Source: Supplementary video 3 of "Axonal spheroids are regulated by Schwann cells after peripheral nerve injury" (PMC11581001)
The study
The authors cut the posterior lateral line nerve (pLLN) of living, anaesthetised 3-day-old zebrafish larvae with a laser and film spheroids, bubble-like swellings on degenerating axons, over time. They ask what becomes of spheroids after they form and whether their surroundings, including Schwann cells, matter.

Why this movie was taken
It is one of the example movies following individual spheroids after axotomy. Neurons express the calcium sensor HuC:GCaMP6s, which shows calcium and spheroids; here it is a single panel in inverted grey, so dark means more signal. The nerve runs left to right (anterior/posterior axis). An arrowhead marks the spheroid of interest. Images are generally maximum projections of 1 µm slices. The printed clock runs from 01:28:00 to 02:33:00 (h:min:s), about 5 min per frame; its zero is presumably the injury. Scale bar 10 µm.

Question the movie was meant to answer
How do the shape, size and signal of individual spheroids on an injured nerve change over time, if at all?

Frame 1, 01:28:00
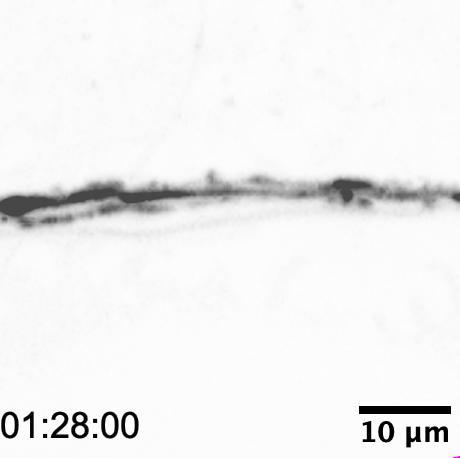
The posterior lateral line nerve is a bundle of sensory axons that carries water-motion signals from neuromasts along the trunk to the hindbrain. Schwann cells accompany the axons but are unlabelled here. A healthy axon keeps cytosolic calcium low with pumps and exchangers, and its cytoskeleton holds it as a thin, even cylinder. Laser axotomy threatens both: in other injured axons, calcium entry activates calpains that cut cytoskeletal proteins, and the membrane can then balloon into spheroids. The experiment asks what becomes of such swellings once formed.

About 88 minutes after the presumed injury, the nerve is still continuous across the field but no longer uniform. Several axon segments are swollen into spindles roughly 4–7 µm long and 1–2 µm thick, strung end to end anteriorly, with another group further posterior that includes a small, rounder bulge. Their strong GCaMP6s signal fits raised calcium, though a thicker segment also simply holds more sensor, and the darkest parts look saturated. Neighbouring axons differ: one below is beaded, and another is thin, faint and largely smooth, so the axons probably are not all at the same stage. None of the swellings is yet a clear, isolated sphere, and a single frame cannot say whether they are growing or stable.

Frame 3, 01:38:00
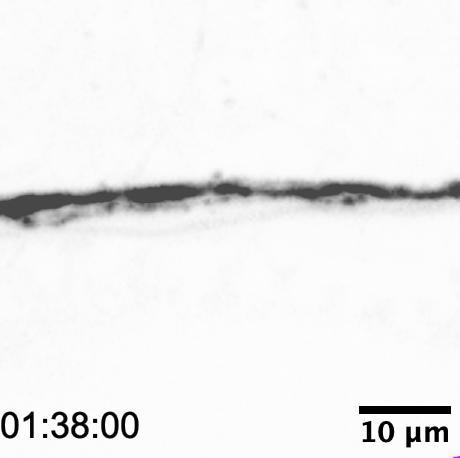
The main injured axon or axon group is probably losing control of calcium along its length first, then dividing into separate swellings. By 01:33, strong GCaMP6s signal had filled the formerly thin, weak stretch between the anterior and posterior swellings, making a fairly even cord. By 01:38 that cord has pinched into spindles about 4–14 µm long and up to 2.5 µm thick, joined by narrow necks; the roughly 4 µm one at mid-nerve is new.

The faint, smooth axon below stays faint, which argues against a general brightness change and for a difference between axons. Calcium-activated calpains could be weakening the cytoskeleton so that membrane tension beads the tube, but neither is visible here. Cytoplasm carrying more sensor into the thin stretch could also raise the signal, and saturation hides any further rise.

The small round bulge posteriorly has shrunk and weakened by 01:33, yet a small body persists at the same place just below the cord, beside a second one. It may have separated from the swelling above it, or it may belong to a neighbouring axon that had already beaded.

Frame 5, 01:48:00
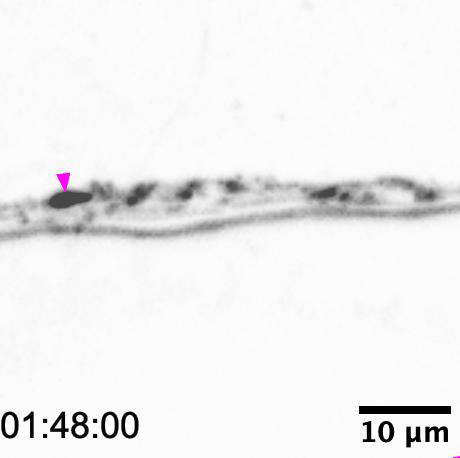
The main injured axon or axon group is now breaking up, which in other degenerating axons follows collapse of the cytoskeleton. By 01:43 the long mid-nerve spindle had divided into two rounded bodies about 2 µm across while the posterior segment broke into irregular pieces. By 01:48 most of the cord has become small, separate fragments with much weaker GCaMP6s signal. Membrane rupture could explain so fast a loss if the sensor escaped: calcium is far higher outside an axon, so a tear would let calcium in rather than out. Falling calcium in fragments that reseal would look the same here.

The marked spheroid is the exception. It probably formed from a bulge on the anterior swelling and stays saturated, about 5 µm long and just under 2 µm thick, after its connecting segments faded; its membrane probably still retains sensor and high calcium.

Meanwhile the faint axon below has become much stronger yet remains smooth. It may be entering its own calcium rise, as the main cord did before pinching, although a change in focus could contribute. The opposite changes in neighbouring axons argue against uniform dimming.

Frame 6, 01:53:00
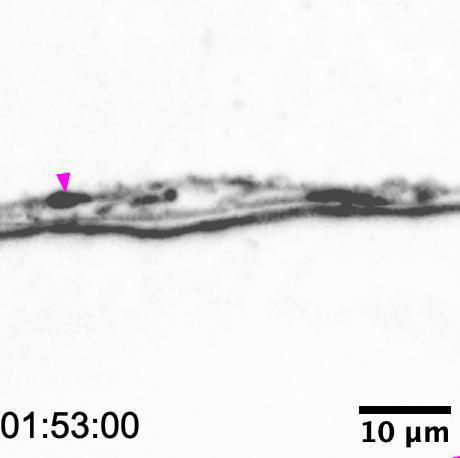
The lower axon is now probably undergoing the calcium failure that the main cord went through about 20 minutes earlier. Its GCaMP6s signal has risen from moderate to saturated along almost the whole visible length, roughly 50 µm. The axon remains a continuous tube about 1 µm thick, so here the calcium rise precedes any fragmentation. A rise along the whole axon, with clean background, makes the earlier focus explanation less likely. Five-minute sampling cannot show whether calcium spread as a wave or entered everywhere at once.

The lower axon is not alone: a second thin, smooth axon just above it has roughly doubled its signal in the same five minutes without saturating. Some neighbours are therefore failing close together, long after the main cord.

In the disintegrating bundle, the mid-nerve remnants have rearranged into a short spindle and a sphere about 1.3 µm across. Posteriorly, a saturated swelling about 9 µm long has appeared where there were small fragments. The second thin axon appears to lead into it, so that axon may be swelling there; fusion of the old pieces, or renewed calcium in them, would look the same in this projection.

The marked spheroid stays about 5 µm long and saturated, its anterior end slightly rounder, which suggests that it still retains its sensor.

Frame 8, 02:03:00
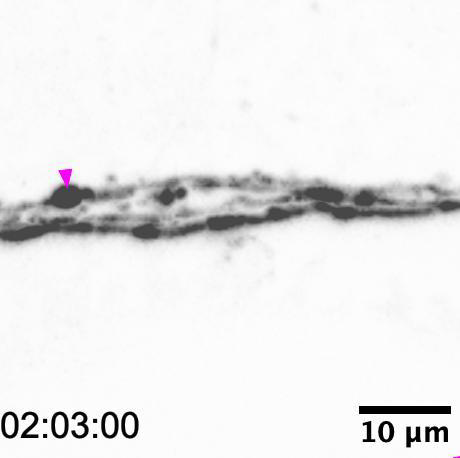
The lower axon has now gone from calcium overload to beading, the same order seen in the main cord, which strengthens the idea that each axon, or small group of axons, fails on its own schedule. Its saturated tube stayed smooth through 01:58, then by 02:03 had gathered into swellings about 2–4 µm long, spaced roughly 6–11 µm apart and joined by thinner necks, several with weaker GCaMP6s signal. So abrupt a change along the whole visible length suggests that the cytoskeleton gave way almost everywhere, letting membrane tension squeeze cytoplasm into beads. Osmotic swelling could also contribute, and the cytoskeleton is not labelled.

The long posterior swelling split by 01:58 and is now a spindle about 4 µm long beside a round body about 2 µm across. The marked spheroid has also thickened, from about 1.8 to 2.3 µm, with a small posterior bud, while its length stayed about 5 µm. If it is round in cross-section it has gained volume, perhaps by 40%, so rearranging its own cytoplasm is not enough: cytoplasm has probably flowed in along the strands beside it, or water has entered.

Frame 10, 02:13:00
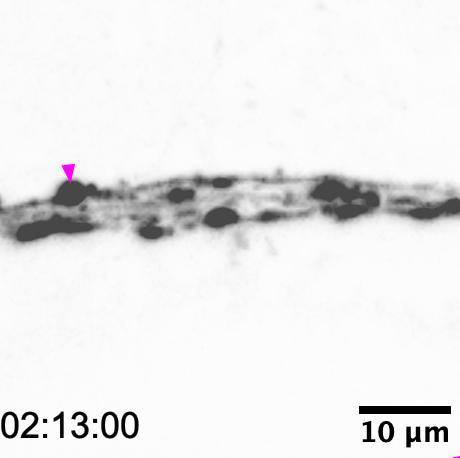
The lower axon has now broken up, about 5–10 minutes after beading, which closely matches the delay in the main cord. By 02:08 its necks had opened into gaps, leaving a mid-nerve rod about 8–9 µm long. By 02:13 most of that rod had gathered into an ovoid about 4 µm long and over 2 µm thick, with a weak strand to a smaller remnant. The ovoid could hold roughly the rod's volume, so retracting cytoplasm probably accounts for much of its growth, with little swelling needed. Surface tension acting on a tube without cytoskeletal support would do this. The process is uneven: the anterior piece remains about 8–9 µm long.

The marked spheroid outlasts this second collapse, still saturated, slightly rounder and keeping its posterior bud. The two small mid-nerve spheres now form one elongated body, and the posterior swellings crowd together; fusion or simple overlap would look the same in this projection.

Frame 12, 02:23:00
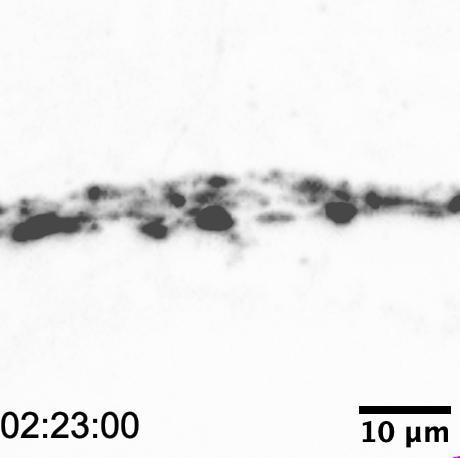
The marked spheroid has ended its life abruptly. After about 25 minutes saturated and thickening, its main body had lost its signal by 02:18, with no shrinkage beforehand at this sampling. Rupture with escape of the sensor would explain that speed and fits a swelling body; in cultured mouse sympathetic axons, spheroids enlarge and then become leaky (PMC7508847). A fall in calcium within an intact membrane could look the same, and engulfment is not excluded. Its posterior bud persists as a sphere about 1.5 µm across, so it was probably already sealed off. Many neighbours stayed saturated, which argues against a focus change.

A saturated swelling near the posterior edge of the field also gave way to weaker strands between 02:13 and 02:18. The upper posterior swelling faded to a diffuse patch by 02:23, as did the small remnant of the lower axon, while a thin axon along the upper edge broke into granules.

The lower axon's ovoid instead enlarged to about 4.2 by 2.8 µm. Its estimated volume roughly doubled in ten minutes, although its strand to the posterior remnant had gone by 02:18, so water entry now looks more plausible than before. Its anterior neighbour scarcely grew, which argues against simple spreading of saturated signal, although merging remnants could add some volume.

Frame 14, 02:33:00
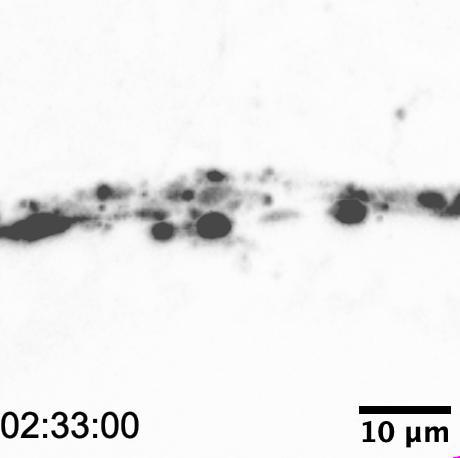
The surviving axon pieces are now rounding up into closed spheroids, with surface tension probably shaping cytoplasm that no longer has a skeleton. The lower axon's ovoid shortened from about 4.2 to 3.9 µm at much the same thickness, 2.8–2.9 µm, so its volume changed little: the enlargement that ended by 02:23 has stopped. Its anterior neighbour rounded slightly, to about 2.3 by 1.9 µm. The large posterior spheroid presses against a smaller one, yet a thin line of weaker signal between them suggests that they have not fused.

The sphere at mid-nerve in the upper bundle behaves differently. It has shrunk to little more than 1 µm across while staying strongly labelled, so it is losing volume rather than dimming as a whole; budding or gradual removal could do this.

Further posterior, a weak strand was replaced by 02:33 with a saturated ovoid about 3 µm long, which either gathered from the strand or pinched off a swelling at the field's edge.

The upper posterior swelling spread as a faint patch by 02:28 and was almost gone by 02:33, as dispersing leaked sensor would be, though falling calcium could contribute. The marked spheroid has not returned. Spheroids here change shape and disappear individually; what clears them remains unseen, since Schwann cells are unlabelled.

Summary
The posterior lateral line nerve's sensory axons normally rely on pumps to keep calcium low and on a cytoskeleton to stay thin and even. After the presumed cut, axons here lost both, at different times. The main axon or axon group was already swollen at 01:28. It filled with strong GCaMP6s signal by 01:33, pinched into spindles by 01:38 and was largely fragmented by 01:48. The lower axon was faint until 01:43, stronger but still smooth at 01:48, saturated by 01:53, beaded by 02:03 and broken into separate bodies by 02:13; a thin axon just above it brightened over the same minutes. In other injured axons, calcium-activated calpains cut the cytoskeleton; probably that let membrane tension bead these tubes and round the fragments. The marked spheroid stayed saturated and thickened from 01:48 to 02:13, then had lost its signal by 02:18, possibly by rupture. By 02:33 the nerve was a row of separate bodies: several closed spheroids, a long anterior swelling and fading remnants.

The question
Spheroids on this nerve change continually, and some disappear. The marked one appeared as a spindle about 5 µm long and just under 2 µm thick (01:48), thickened to about 2.5 µm with a posterior bud (02:13), perhaps doubling its volume, then vanished between frames (02:13–02:18) without first shrinking, leaving a sphere probably derived from its bud. Others took different paths. The lower axon's ovoid roughly doubled in volume (02:13–02:23), then held its size. A mid-nerve sphere in the upper bundle shrank (02:18–02:33), and the upper posterior swelling faded through a diffuse patch (02:18–02:33). The authors' film captioned as showing breakdown continues this same nerve, and there the ovoid later divides into smaller bodies. The movie answers clearly for shape and persistence but only partly for signal and size: saturation hides calcium changes and may inflate size, and projection confuses fusion with overlap. It does not show what removes spheroids.

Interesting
1. The lower axon reached saturating signal along its visible length while still smooth, 5–10 minutes before beading. Calcium entry may trigger cytoskeletal collapse. In cultured mouse sensory axons too, a late calcium influx precedes swelling and fragmentation, though fragmentation there follows by about 100 minutes (PMC8612704). The order is well supported in this axon, but causation is not. Faster imaging with a microtubule marker, with and without axonal calpastatin (a calpain inhibitor), would test it.

2. Axons ran a similar sequence in at least two groups about 20 minutes apart. Axon-intrinsic differences, such as NAD⁺ supply or SARM1 activity, could set each delay; in cultured mouse axons the onset varies widely between axons while the order of events is consistent (PMC8612704). Damage spreading from dying neighbours is an alternative, and might fit the near-simultaneous rise in the lower axon and the one above it. I am fairly confident of the asynchrony, not of its cause. Sparse labelling of single axons, with NAD⁺ sensors or *sarm1* mutants, could separate these.

3. Spheroids lost signal either between two frames (the marked one) or through a pale, diffuse stage (the upper posterior swelling). This might reflect rupture versus slow leakage or calcium removal, but it may be one process sampled too coarsely: in the authors' shrinking-spheroid film, at 90 seconds per frame, a large spheroid pales over roughly five minutes before its outline breaks up. I am therefore unsure that there are two routes. The marked spheroid's thickening beforehand fits a build-up to rupture. A calcium-insensitive cytosolic label, a membrane label and labelled Schwann cells, filmed every few seconds, would test it.

